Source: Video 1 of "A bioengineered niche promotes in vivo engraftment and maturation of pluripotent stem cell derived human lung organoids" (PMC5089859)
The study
The authors make lung organoids from human embryonic stem cells, seed them at day 1 on porous PLG (plastic polymer) scaffolds, culture them for 5 to 7 days, and place them in the epididymal fat pad of immunodeficient NSG mice. The tissue is retrieved weeks later and compared with organoids kept in vitro and with fetal and adult human lung.

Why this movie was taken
It is part of the description of living epithelium micro-dissected from the airway-like structures of retrieved transplants. The frames look like greyscale to brownish transmitted-light images, with no fluorescent marker or stain mentioned. There is one panel. The caption says clips were taken at various magnifications marked on the video; the first and last frames show the same field, with a bar labelled only '50 pixel'. There are 95 frames; frame interval, real duration and true scale are not given. The stem cell line (probably UM63-1, the default) and transplant age (probably 8 weeks) are not stated for this movie.

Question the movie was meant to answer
Is there any activity in the living dissected epithelium, and if so, where and of what kind?

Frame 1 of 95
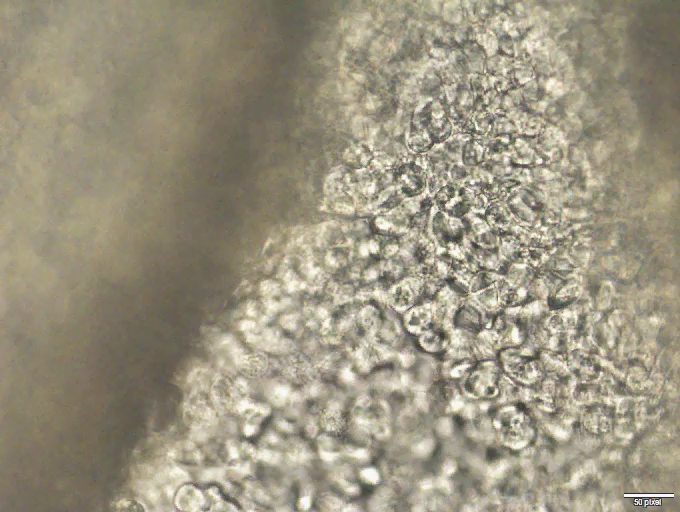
This is a living scrap of human airway-like epithelium, grown from embryonic stem cells as lung organoids, matured on a scaffold in a mouse fat pad, then cut free. In native human airway, basal cells anchor the sheet and renew it, secretory cells release mucus and protective proteins, and multiciliated cells beat hundreds of apical cilia, driven by ATP-powered dynein, to sweep mucus along. Beating therefore needs more than the right cell identity: basal bodies must dock, axonemes must assemble, and the cell must still make ATP. Filming unfixed tissue tests that function, which fixed sections cannot.

In this frame the fragment holds together as a dense mass of small cells, with contrast coming only from refraction. Polygonal outlines fit tightly together in the upper part, as expected if an epithelial sheet is seen partly face-on. Rounder, refractile cells lie among them and lower down; they could be secretory cells, or cells rounding up after dissection, and shape alone cannot decide. The fragment's margins are fuzzy, but defocus blurs them, so I cannot identify cilia there. Cell viability and any beating remain open: one still cannot show motion, and later frames must reveal localized, repeated movement distinct from drift of the whole piece.

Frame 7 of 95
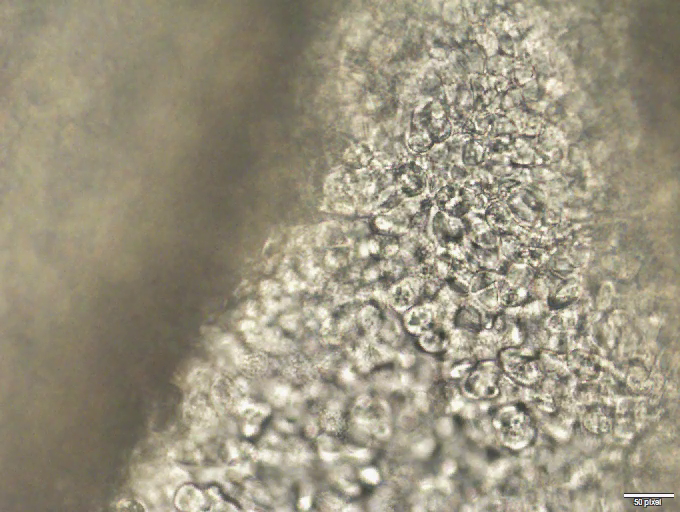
The epithelium is active: about a dozen small patches flicker rapidly from frame to frame while the cells around them hold still, which is what cilia beating on anchored multiciliated cells should look like. The strongest patches lie beside the box-shaped cell in the upper sheet, above the two large round cells at the sheet's lower end, and along the flank of the granular round cell below those. Change there is about six to seven times that in equally sharp, quiet neighbours, so it is not ordinary video flicker.

Cell outlines and neighbours do not shift, so the motion belongs to something fine carried by the cells, not to contraction or drift. Dynein bending cilia at the apical surface would do this, and would need ATP, so these cells are probably alive. No marker identifies cilia here. The streaked margin of the fragment, by contrast, is quiet.

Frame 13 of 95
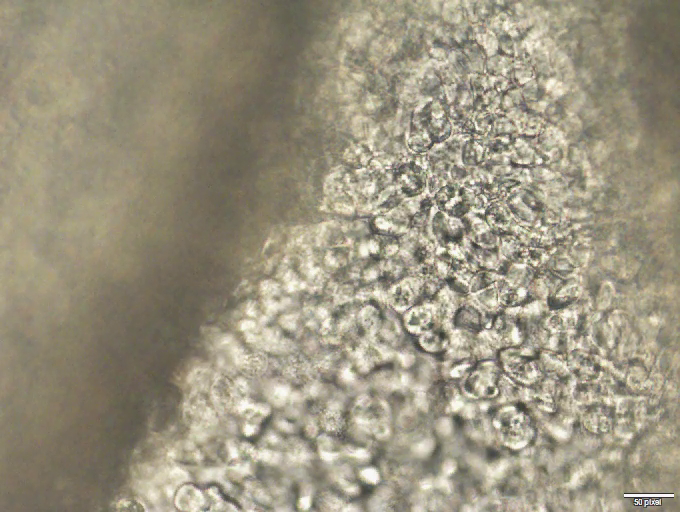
The same patches keep flickering in the same places, so the source is anchored in particular cells. The brightest activity stays beside the box-shaped cell, above the two large round cells and along the flank of the granular round cell, with further patches on the side of the sheet nearest the open fluid. Basal bodies docked at the apical cortex would hold cilia in place in this way, whereas loose debris or mucus should drift off.

Between the patches the paired rounder cells and wedge-shaped cells stay unchanged, with no blebbing or detachment, so the beating cells do not visibly drag their neighbours. No particle is visibly carried along the fragment's edge. That says little about current, because the fluid offers no clear tracer. The patchiness suggests that multiciliated cells are interspersed among cells without visible beating, although cilia out of focus would be missed.

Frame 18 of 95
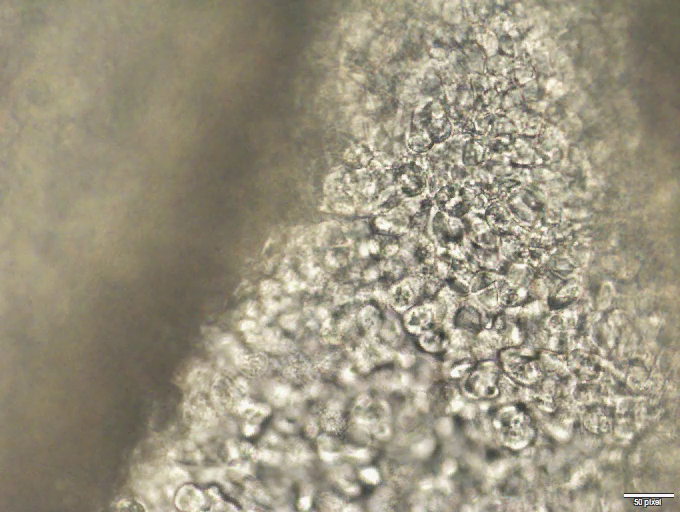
Ciliary beating probably continues: the active patches change strongly between frames while cell shapes and contacts stay fixed. Above the two large round cells, a pale, cell-sized area with fine lining is redrawn from frame to frame inside an unmoving border. Cilia seen obliquely or face-on over an apical surface would give this picture, because they alter how light refracts above a cell whose body stays still.

The thin margin with its short horizontal streaks is not part of this activity. It varies no more than the quiet cells just inside it, so it needs no beating to explain it; a fold, fibres or a fixed image texture would do. The activity therefore lies mainly within the face of the packed sheet instead of along its profile, as expected if much of the apical surface faces toward or away from the viewer.

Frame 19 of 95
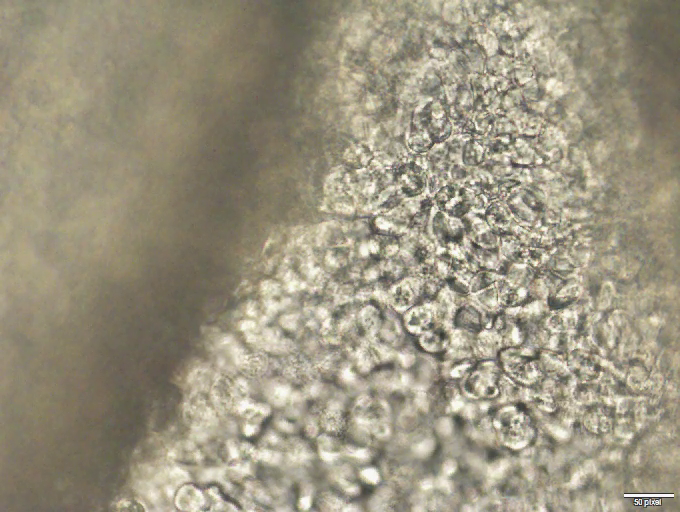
Within one frame step the active patches are redrawn again, while the packed cells around them keep their outlines and contacts. Beside the box-shaped cell and above the two large round cells, the change is nearly seven times that in quiet tissue, so the motion is fast enough to be substantially different from one frame to the next.

That speed fits dynein-driven cilia and is too fast for cell crawling, contraction or swelling, none of which is visible. One step cannot show a rhythm. The short streaks at the margin beside the lower sheet stay in place and change no more than ordinary flicker, so they behave as a fixed structure or image texture, not as moving cilia. Viable cells making ATP remain the likely basis of the patches, since axonemes need it to bend.

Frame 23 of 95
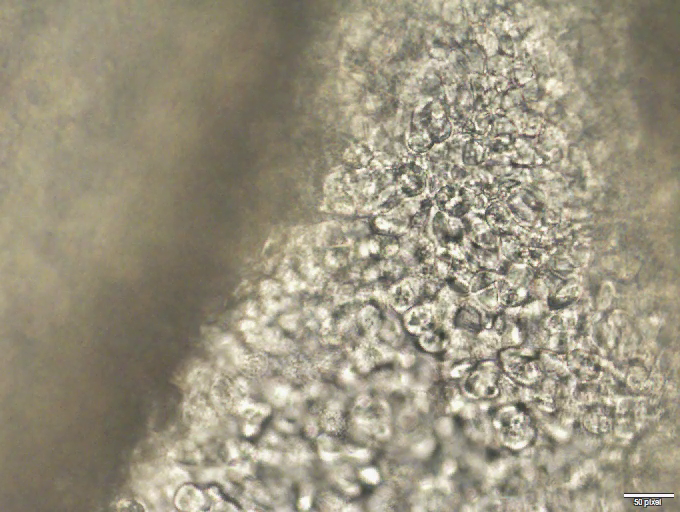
The pale area above the two large round cells shows the activity most directly: across these five frames its fine lines shift, fade and change slant inside a fixed cell-sized outline. Probably these are tufts of cilia caught at successive positions of a beat, bent by dynein while their basal bodies stay put. Individual cilia cannot be followed, and the lines may be bundles.

Similar rapid change continues beside the box-shaped cell, along the flank of the granular round cell and next to the wedge-shaped cells, while the large round cells just below keep their borders and contents. This contrast between moving surface and still cell body argues against drift or contraction. It is also what an epithelium needs: junctions and the apical cortex hold the sheet firm while cilia work above it. The streaks along the thin margin again vary only within flicker.

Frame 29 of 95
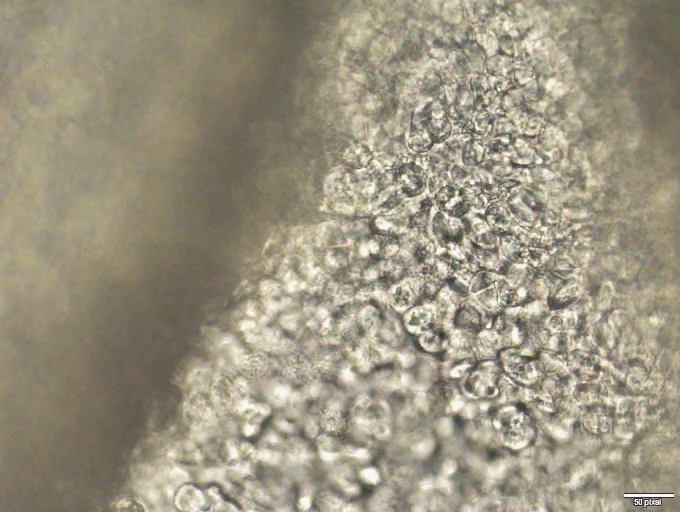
The multiciliated-looking patches keep moving through all seven frames, and none spreads, fades or migrates. The area above the two large round cells is strongest, at about eight times the change in quiet tissue; patches beside the box-shaped cell, next to the wedge-shaped cells and on the fluid side of the sheet persist at lower strength.

Staying in place argues against drifting mucus or debris, and repeated reversal without net displacement argues against growth, flow or rearrangement. Anchored cilia remain the best explanation. The difference in strength between patches could reflect cilia number, viewing angle or focus, so it does not rank how hard the cells beat. The short streaks at the margin are equally persistent but do not move, which fits a fold, fibre or fixed image texture. Persistent motion, unlike persistent position, is the evidence for beating.

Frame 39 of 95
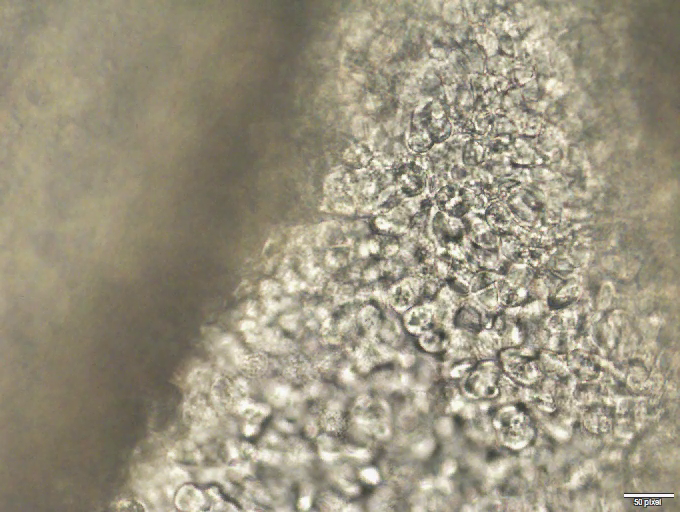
The moving patches now show a rhythm, which strengthens the case for ciliary beating. So far the area above the two large round cells has returned to a similar state about every 2.5 frames, the patch beside the box-shaped cell about every 2.4, and the flank of the granular round cell about every 3. Granules jiggling by thermal motion in a damaged cell would flicker at no preferred rate, so a repeating motor-driven bend fits better.

The differing rates suggest that each patch keeps its own tempo, with no common clock across the sheet. A camera artefact should impose one rate everywhere and would also affect the still cells between patches. The true beat could be faster than it appears, because so few frames fall within each cycle. The rounder cells show no progressive swelling, and the streaked stretch stays quiet.

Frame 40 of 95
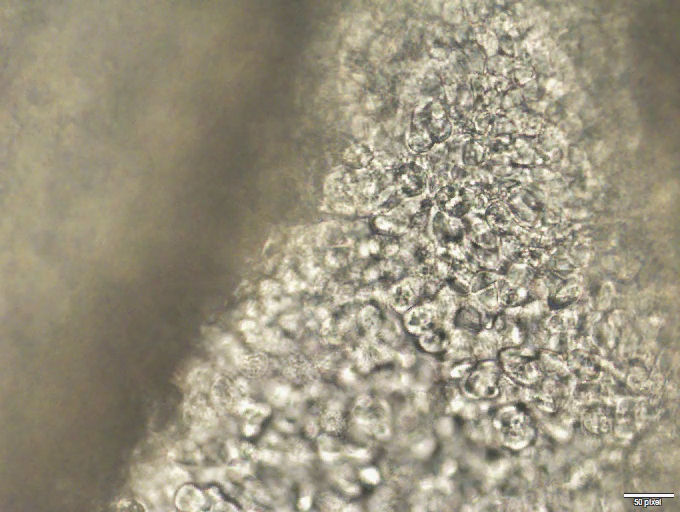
Beating continues through this single-frame step, but not by the same amount everywhere. The patch above the two large round cells changes only about half as much as usual, while the patch beside the box-shaped cell and the flank of the granular round cell change about as before. Cilia sampled twice at similar positions in their cycle would look nearly unchanged, so this need not mean that dynein slowed, and patches at different phases should not all be affected together.

The wedge-shaped cells sharing corners and the paired rounder cells keep their outlines and contacts, so junctions show no slipping. Quiet cells flicker slightly more than usual in this step, probably from video compression, yet the active patches remain several times above them. The streaks beside the sheet stay still.

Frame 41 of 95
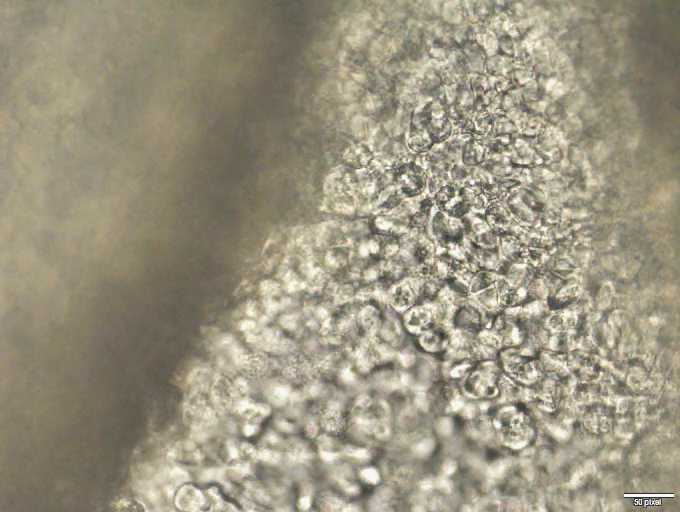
The fine borders and granules beside the box-shaped cell are redrawn in this single-frame step while the larger cells around them stay put, and this is probably cilia beating nearly face-on. The change there is about five times that in the rest of the tissue, even though quiet cells flicker a little more than usual in this step, so compression alone does not explain it.

The area above the two large round cells changes more strongly still. Seen from above, beating cilia alter refraction over an anchored cell without moving its outline, which matches both sites. The paired rounder cells, the oval cell and the wedge-shaped cells keep their shapes and contacts, so the sheet is neither contracting nor rearranging beneath the activity. The streaked edge remains quiet.

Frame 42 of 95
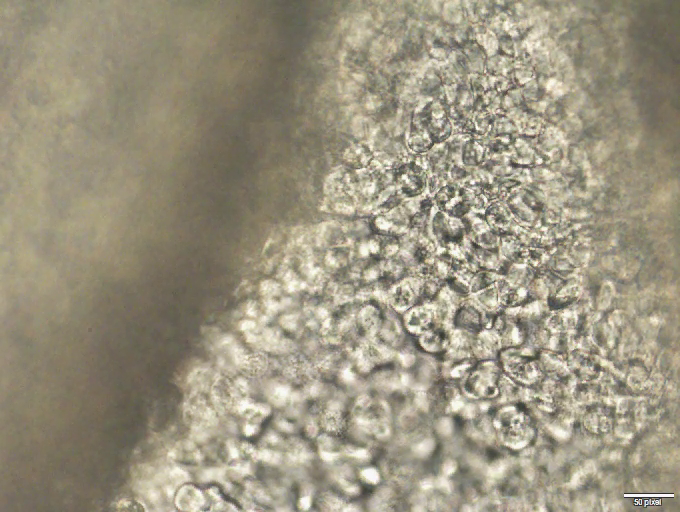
Ciliary beating probably continues in the patch beside the box-shaped cell, which is redrawn again in this single-frame step. Change there is about seven times that of the surrounding tissue, and above the two large round cells about eight times. Some grain does flicker in other cells, but far less, so the disturbance is concentrated where cilia would be expected if only some cells are multiciliated.

The box-shaped cell's own borders stay put, as do the paired rounder cells, the oval cell and the wedge-shaped cells. Moving cilia beside or above it could make its outline look cleaner or rougher from frame to frame without any change in the cell. Active dynein is therefore the likeliest driver, and local ATP supply its likely fuel, although neither is reported directly. The streaks at the sheet's edge show no such motion.

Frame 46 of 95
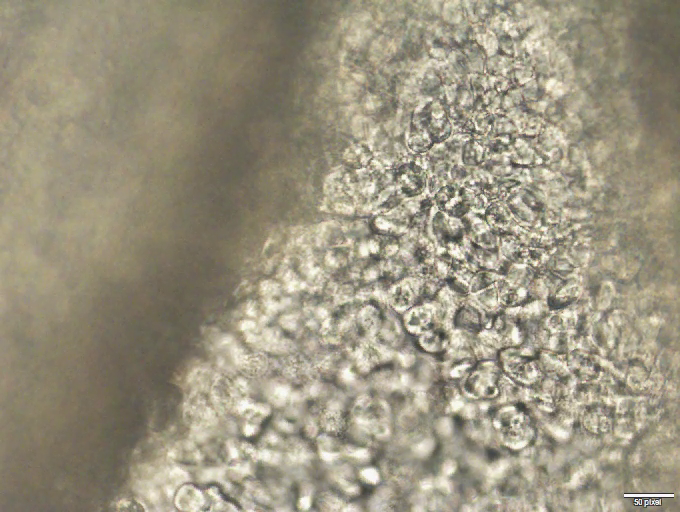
The active patches keep oscillating, and weaker motion is also present beyond the streaked edge. Near the dark-rimmed lens-shaped cell, small areas among the blurred, rounded cells just outside the sharp sheet change two to three times as much as quiet tissue, while the cells' outlines stay put. Multiciliated cells probably continue there out of the focal plane, where blur would weaken the signal of their cilia.

Within focus, the patches above the two large round cells, beside the box-shaped cell and on the fluid side of the sheet remain strongest. The large oval and wedge-shaped cells do not contract, shed or slide. The streaked stretch lying between sharp and blurred cells is quiet even though tissue on both sides contains moving patches, so it marks a fold or an image texture better than a ciliated border.

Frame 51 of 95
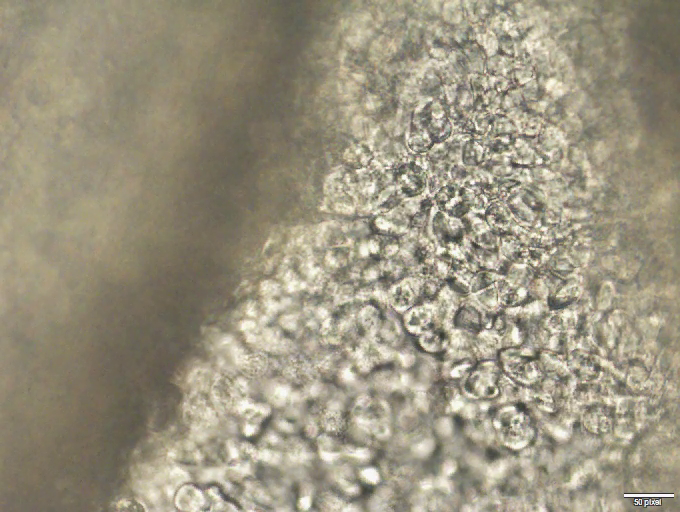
The epithelium behaves as a mosaic: cell-sized patches move rapidly while cells between them are still. Over these six frames activity continues above the two large round cells, beside the box-shaped cell, next to the wedge-shaped cells, on the fluid side of the sheet and more weakly in the blurred tissue. The large oval cell with its internal bar and the dark-rimmed lens-shaped cell do not contract, extrude or visibly swell.

Native human airway has such a mixture, with multiciliated cells among secretory cells and above basal cells, and cultured human airway cells also carry their ciliated cells in patches (PMC6467870). The still cells here could be secretory or immature cells, or ciliated cells turned or focused away; shape alone cannot decide. Fine horizontal lines on the streaked edge and on rounder cells lower down do not mark the activity.

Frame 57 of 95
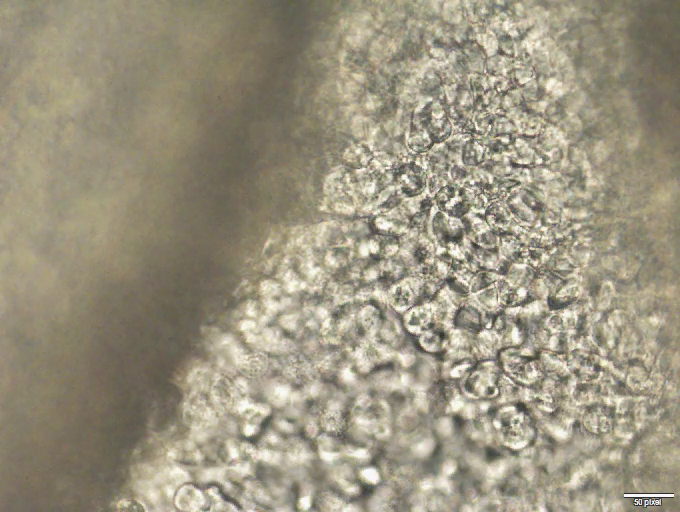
Beating continues next to a cell that shows none: the flank of the large granular round cell oscillates strongly, at over six times the change in quiet tissue, while the granules inside that cell hold their pattern. The moving surface therefore probably belongs to a neighbour or lies in another focal plane, and its cilia do not visibly shake the granular cell.

The steady granules weakly favour an intact cytoplasm, since in damaged, swollen cells granules often jiggle freely. The comparison is informative because the same video records rapid motion just beside them, although very small jiggling could still be missed. The granular cell could be secretory, holding product for release, or simply stressed; no granule release is visible. The oval and lens-shaped cells keep their outlines, and the streaked stretch stays quiet.

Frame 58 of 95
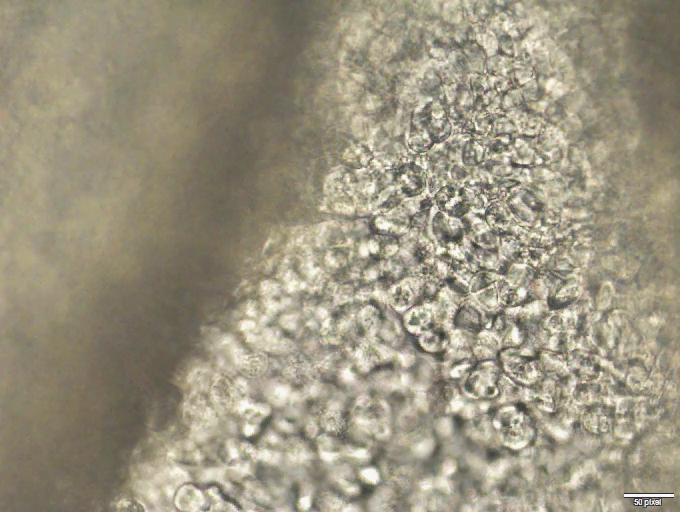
The cilia-like motion is again present within this single-frame step, in the patches above the two large round cells, beside the box-shaped cell, along the flank of the granular cell and on the fluid side of the sheet. Each changes several times more than the still cells, whose outlines and contacts hold.

Because this video records such rapid local motion even between neighbouring frames, it has not simply smoothed fine movement away. Stillness in a sharply focused cell, such as an oval or wedge-shaped one, therefore carries some weight: those visible faces probably carry no large beating tuft. It does not exclude cilia on a hidden apical side or below the focal plane, nor does it say that the cell is inactive in other ways. The streaked stretch again shows no motion of its own.

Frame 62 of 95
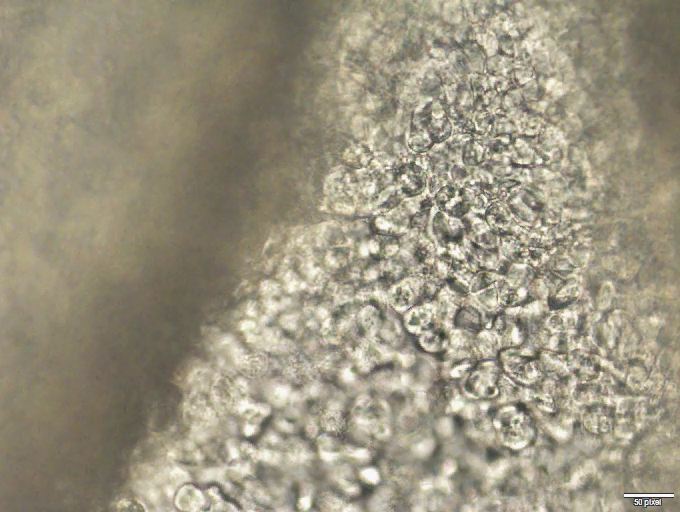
Beating is present close to the oval cell, but not in the streaks. A small patch between that cell and the streaked edge changes about two and a half times as much as quiet tissue, whereas the streaks themselves vary only within flicker. Probably a multiciliated cell sits there, partly out of focus, while the streaks belong to a fold, fibres or the image itself.

Pointing away from the cells does not make the streaks cilia: cilia of living, beating cells should bend back and forth, and these do not. Still cilia cannot be excluded. The stronger patches above the two large round cells and beside the box-shaped cell keep oscillating, and the paired rounder and wedge-shaped cells keep their outlines and neighbours. The activity remains spread over many sites within an otherwise steady sheet.

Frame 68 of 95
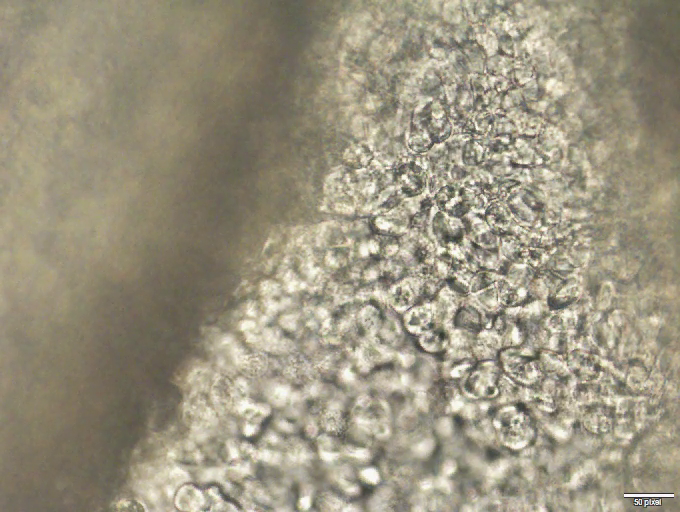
Ciliary beating probably continues across the sheet at similar strength, and a slower motion is now clear in the blurrier tissue below. There one patch has swung back and forth about once every 15 frames, against roughly 2.5 to 3 frames in the strongest sharp patches. It could be a sluggish tuft, mucus or fluid rocked by hidden cilia, or a fast beat sampled too sparsely; these frames cannot separate them.

Beating has a purpose only if it moves fluid or mucus, and here no particle is visibly carried. With no clear tracer near the active patches, this leaves transport untested. The faint line extending several cell widths past the streaked edge is too long for one cilium, since human airway cilia measure about 7 µm (PMC2790614), and shows no tugging. It may be mucus, matrix or a video artefact.

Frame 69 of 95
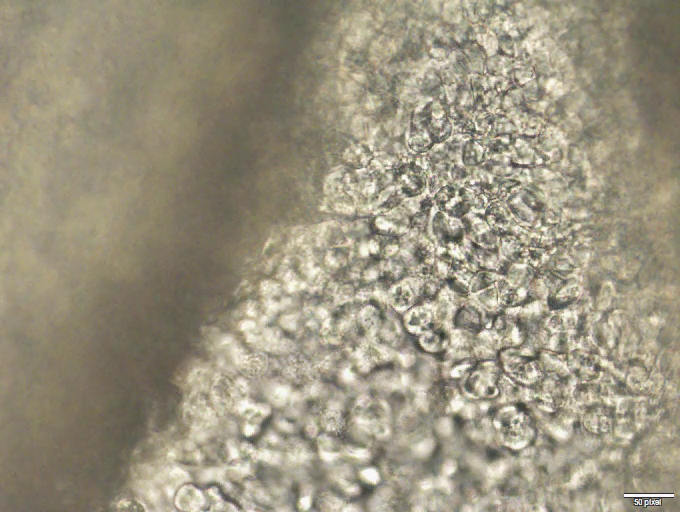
The active patches move again in this single-frame step while the rest of the epithelium is unusually still. Beside the box-shaped cell and above the two large round cells the change is about eight times that in quiet tissue, making the contrast between beating surfaces and steady cell bodies especially clear.

The paired rounder cells, the oval cell, the wedge-shaped cells and the dark-rimmed lens-shaped cell keep their outlines and contacts, so the junctions again show no slipping or pulling. The short streaks at the sheet's edge stay in place and are as quiet as these cells, which supports a fold or fixed texture. The longer faint line also shows no bending. If dynein is powering the moving patches, as seems likely, its effect is confined to the cells that carry cilia.

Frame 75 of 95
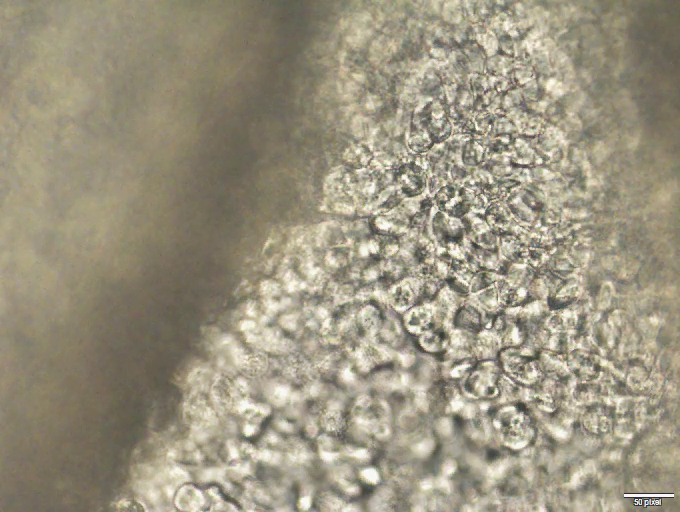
The beating shows no sign of running down: the patches above the two large round cells, beside the box-shaped cell and on the fluid side of the sheet move about as strongly as they did at the start. Since dynein uses ATP at each step, steady motion suggests that the cells still supply it after dissection, although the real duration is unknown and may be only seconds.

The streaks near the oval cell keep one direction throughout. Beating cilia should vary in angle or blur into a haze, and the true patches do vary, so the streaks are probably not beating cilia. The paired rounder cells, the oval cell and the wedge-shaped cells keep their outlines and neighbours; the sheet neither contracts nor sheds. This combination of firm junctions and moving surfaces is what a functional ciliated epithelium would require.

